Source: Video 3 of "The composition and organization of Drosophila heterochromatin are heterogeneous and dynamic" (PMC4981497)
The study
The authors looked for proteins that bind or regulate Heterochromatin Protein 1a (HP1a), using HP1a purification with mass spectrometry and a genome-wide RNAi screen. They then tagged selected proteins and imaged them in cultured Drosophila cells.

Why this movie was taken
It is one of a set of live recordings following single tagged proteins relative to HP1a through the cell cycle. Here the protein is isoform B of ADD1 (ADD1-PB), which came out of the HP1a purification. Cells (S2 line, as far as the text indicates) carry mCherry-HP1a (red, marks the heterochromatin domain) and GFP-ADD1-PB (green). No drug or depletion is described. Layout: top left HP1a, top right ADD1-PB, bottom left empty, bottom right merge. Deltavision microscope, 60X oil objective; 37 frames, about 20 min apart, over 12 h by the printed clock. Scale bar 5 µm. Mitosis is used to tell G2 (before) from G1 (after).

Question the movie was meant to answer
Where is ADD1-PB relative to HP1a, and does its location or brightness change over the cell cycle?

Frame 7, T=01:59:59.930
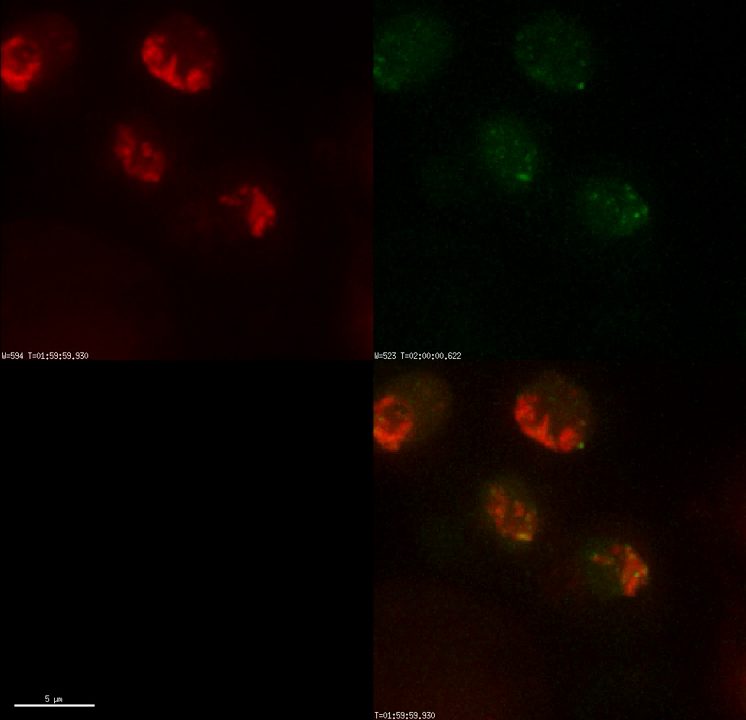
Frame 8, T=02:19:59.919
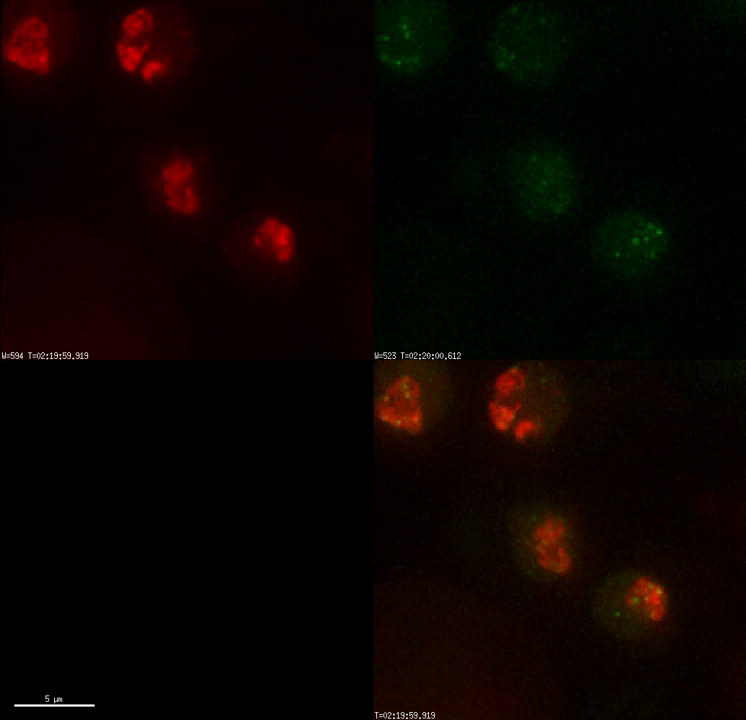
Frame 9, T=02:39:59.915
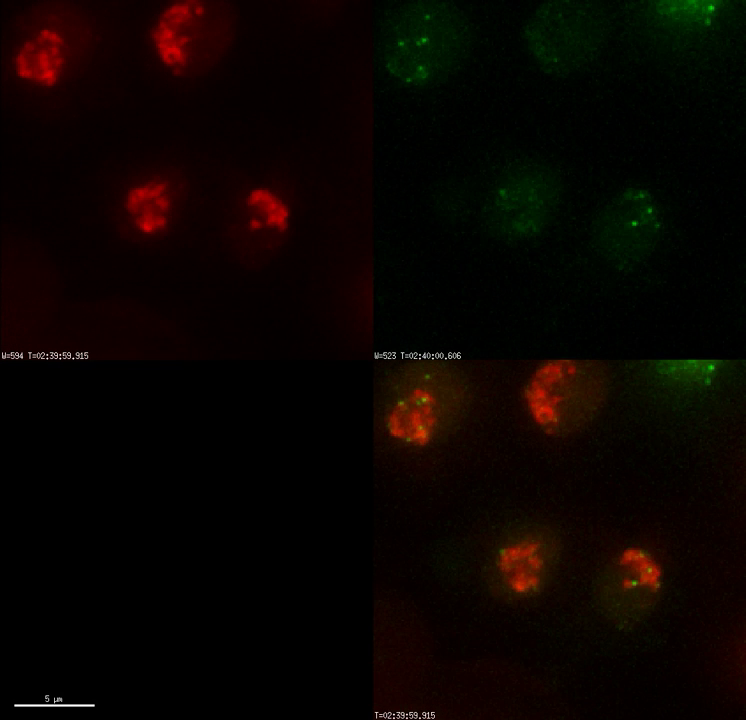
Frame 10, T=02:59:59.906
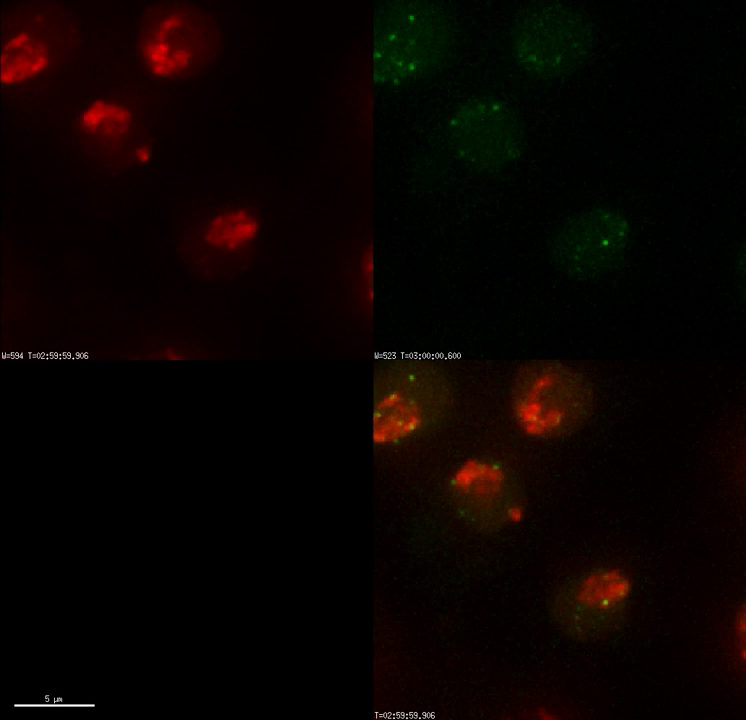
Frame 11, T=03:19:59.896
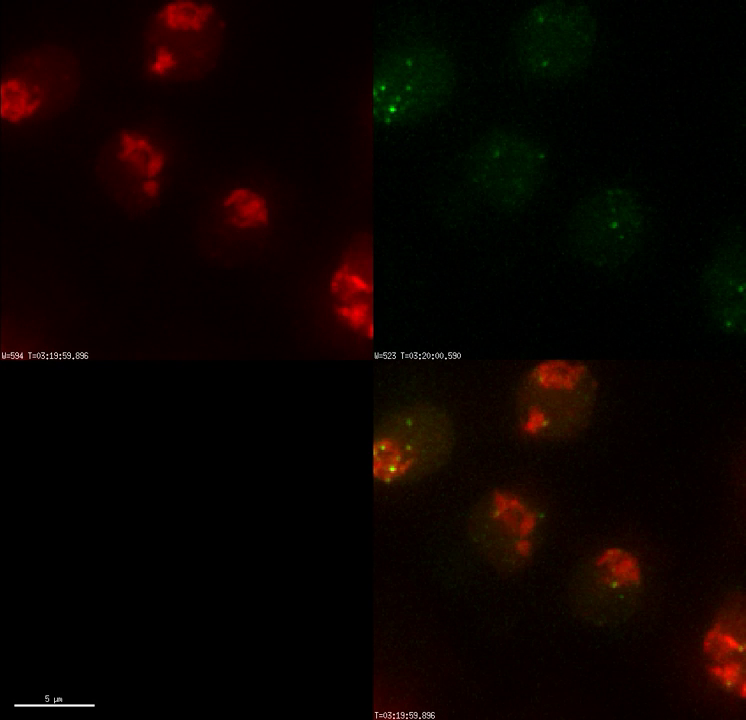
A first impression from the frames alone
Nuclear ADD1-PB falls in step in both sisters after division, then recovers while HP1a stays nearly level. Seen and estimated in the notes: both nuclei fall to about half of their 02:00 signal by about 05:00, then rise about fourfold (upper) and twofold (lower) from their minimum. Two neighbours brighten while the daughters dim, which argues against bleaching. Inference: supply, stability or nuclear retention of ADD1-PB is regulated after mitosis separately from HP1a, for example by G1 degradation or S/G2 accumulation. The fall continues for hours after division, so dilution at division cannot explain it alone.

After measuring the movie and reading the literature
Heterochromatin protein fades after division, recovers unevenly later
In the one dividing fly cell that could be followed, a tagged heterochromatin protein faded at the same rate in both daughter nuclei for about three hours and then brightened again at different times in the two sisters, while the HP1a marker changed much less.

This rests on one division: two of two daughters of a single ADD1-PB cell. Four things count against the first reader's inference. An undivided neighbour dimmed by about 40% between frames 3 and 9, at nearly the daughters' rate, and a second by about 20%. In the upper daughter, which grows by about 30%, a volume-scaled estimate has no significant early slope. HP2 in Video 1 also loses mean signal after division. And HP1a drifts down by about 0.1 per hour in the daughters and one neighbour.

What is seen is still clear. From about 2 h, mean nuclear ADD1-PB falls in both sisters with half-times of 2.0 and 2.1 h, to about 40-45% of its start. Diffuse signal fades as much as foci. HP1a falls by about 18%. Recovery is fourfold in the upper nucleus and 2.4-fold in the lower, with minima at 4.7 and 6.3 h, so the fall is in step and the recovery is not. The neighbours stop dimming by frames 7-9. Over frames 7-15 both rise while both daughters fall; relative to neighbour T the daughters fall by 0.39 and 0.43 per hour. The lower daughter hardly grows and loses about half on every measure. Signal outside the nucleus falls too, so export is not supported.

Other proteins from the stated copia plasmid series, one division each, give a mixed answer. Odj falls slowly (0.10 and 0.05 per hour), FK506-bp1 and Lhr rise or stay level, HP2 falls at an intermediate rate, and XNP daughters could not be separated. A dip of this size was not seen in those six Odj, FK506-bp1 and Lhr daughters, but a dip as such is not special to ADD1-PB.

I think it likely, about 55%, that the balance of supply and loss of tagged ADD1-PB turns negative in early G1 and positive later, with bleaching and nuclear growth adding to the apparent fall. Whether loss speeds up or synthesis slows is untested, as are proteolysis, APC/C and the cell-cycle phase of the rise. More sister pairs, summed z-stacks, free GFP and a half-life measurement are needed.

The source paper already states that ADD1-PB is lower in G1 than G2 and rises at the end of G1 or in S phase, and it shows this pair at 2, 8 and 12 h. What remains new is small: the continued decline after division, its rate, and the unequal timing of recovery in the two sisters.

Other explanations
1. Nuclear growth after telophase (about 25% as main cause; likely contributor). For: U area grows about 30% and its proxy is not significant. Against: L barely grows and its proxy falls about half (-0.20 +/- 0.04/h); integrated signal falls in both.
2. Photobleaching or another field-wide early loss (about 15% as main cause; likely contributor before frame 9). For: T fell 40% and TL about 20% early without dividing; HP1a falls about 0.1/h in U, L and T. Against: T and TL rise over frames 7-15 and both daughters rise later. Net synthesis in T and TL could hide bleaching.
3. Less synthesis from the copia promoter after mitosis, or plasmid loss (about 25%; overlaps with the best explanation, since ADD1-PB must still turn over). For: HP2 also dips (mean about 46 to 30 and 59 to 33, frames 35-43); unequal recovery of the sisters. Against: Odj -0.10 and -0.05/h, FK506-bp1 +0.12 and +0.06/h, Lhr +0.26 and +0.02/h, but longer-lived proteins would hide it.
4. Nuclear exit (about 7%): ring signal falls; out-of-focus cytoplasm not excluded.
5. Focus drift (about 5%): HP1a sharpness steady. Slice or projection is not stated for the video.

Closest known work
Nearest, opened: PMC4981497 (the source). Same cell pair; G1-low, G2-high and later rise already reported and read as loading. Left as new: the fall goes on for about 3-4 h after division in 2 of 2 daughters, its rate, the loss of diffuse as well as focal signal, and the 1.7 h difference in minimum between sisters.
PMC7092677 (opened, keyword passages): dADD1 overexpression and chromatin; no cell-cycle abundance or turnover in those passages.
PMC4249797 (opened, keyword passages): dADD1 isoforms and HP1a; no cell-cycle abundance in those passages.
PMC10074082 and PMC3083515 (abstract openings only): Spd2 controlled by interphase APC/C-Fzr in Drosophila cells, geminin destroyed in G1; generic precedents.
The HP1a-dADD1-HIPP1 paper (Alekseyenko 2014) was not found by search.

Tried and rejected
Claim that undivided neighbours never fall: withdrawn, T fell about 40% and TL about 20% before frames 7-9. Claim that no other protein dips after division: withdrawn, HP2 does, more slowly. XNP as a control: withdrawn, daughters merge in checks. Recovery "in step": rejected. Bleaching as the only cause: rejected for frames 7-15, not for earlier frames. Export and focus loss: not supported. Second ADD1-PB sister pair: T appears to divide at about frames 24-26, but no green daughters could be followed. Unreliable points: U at frame 9 (mask too small), late TL and T at frame 17 (field edge), Odj daughter a integrated signal (tracking split its mask; a check gives 189 and 190 thousand at frames 12 and 20).

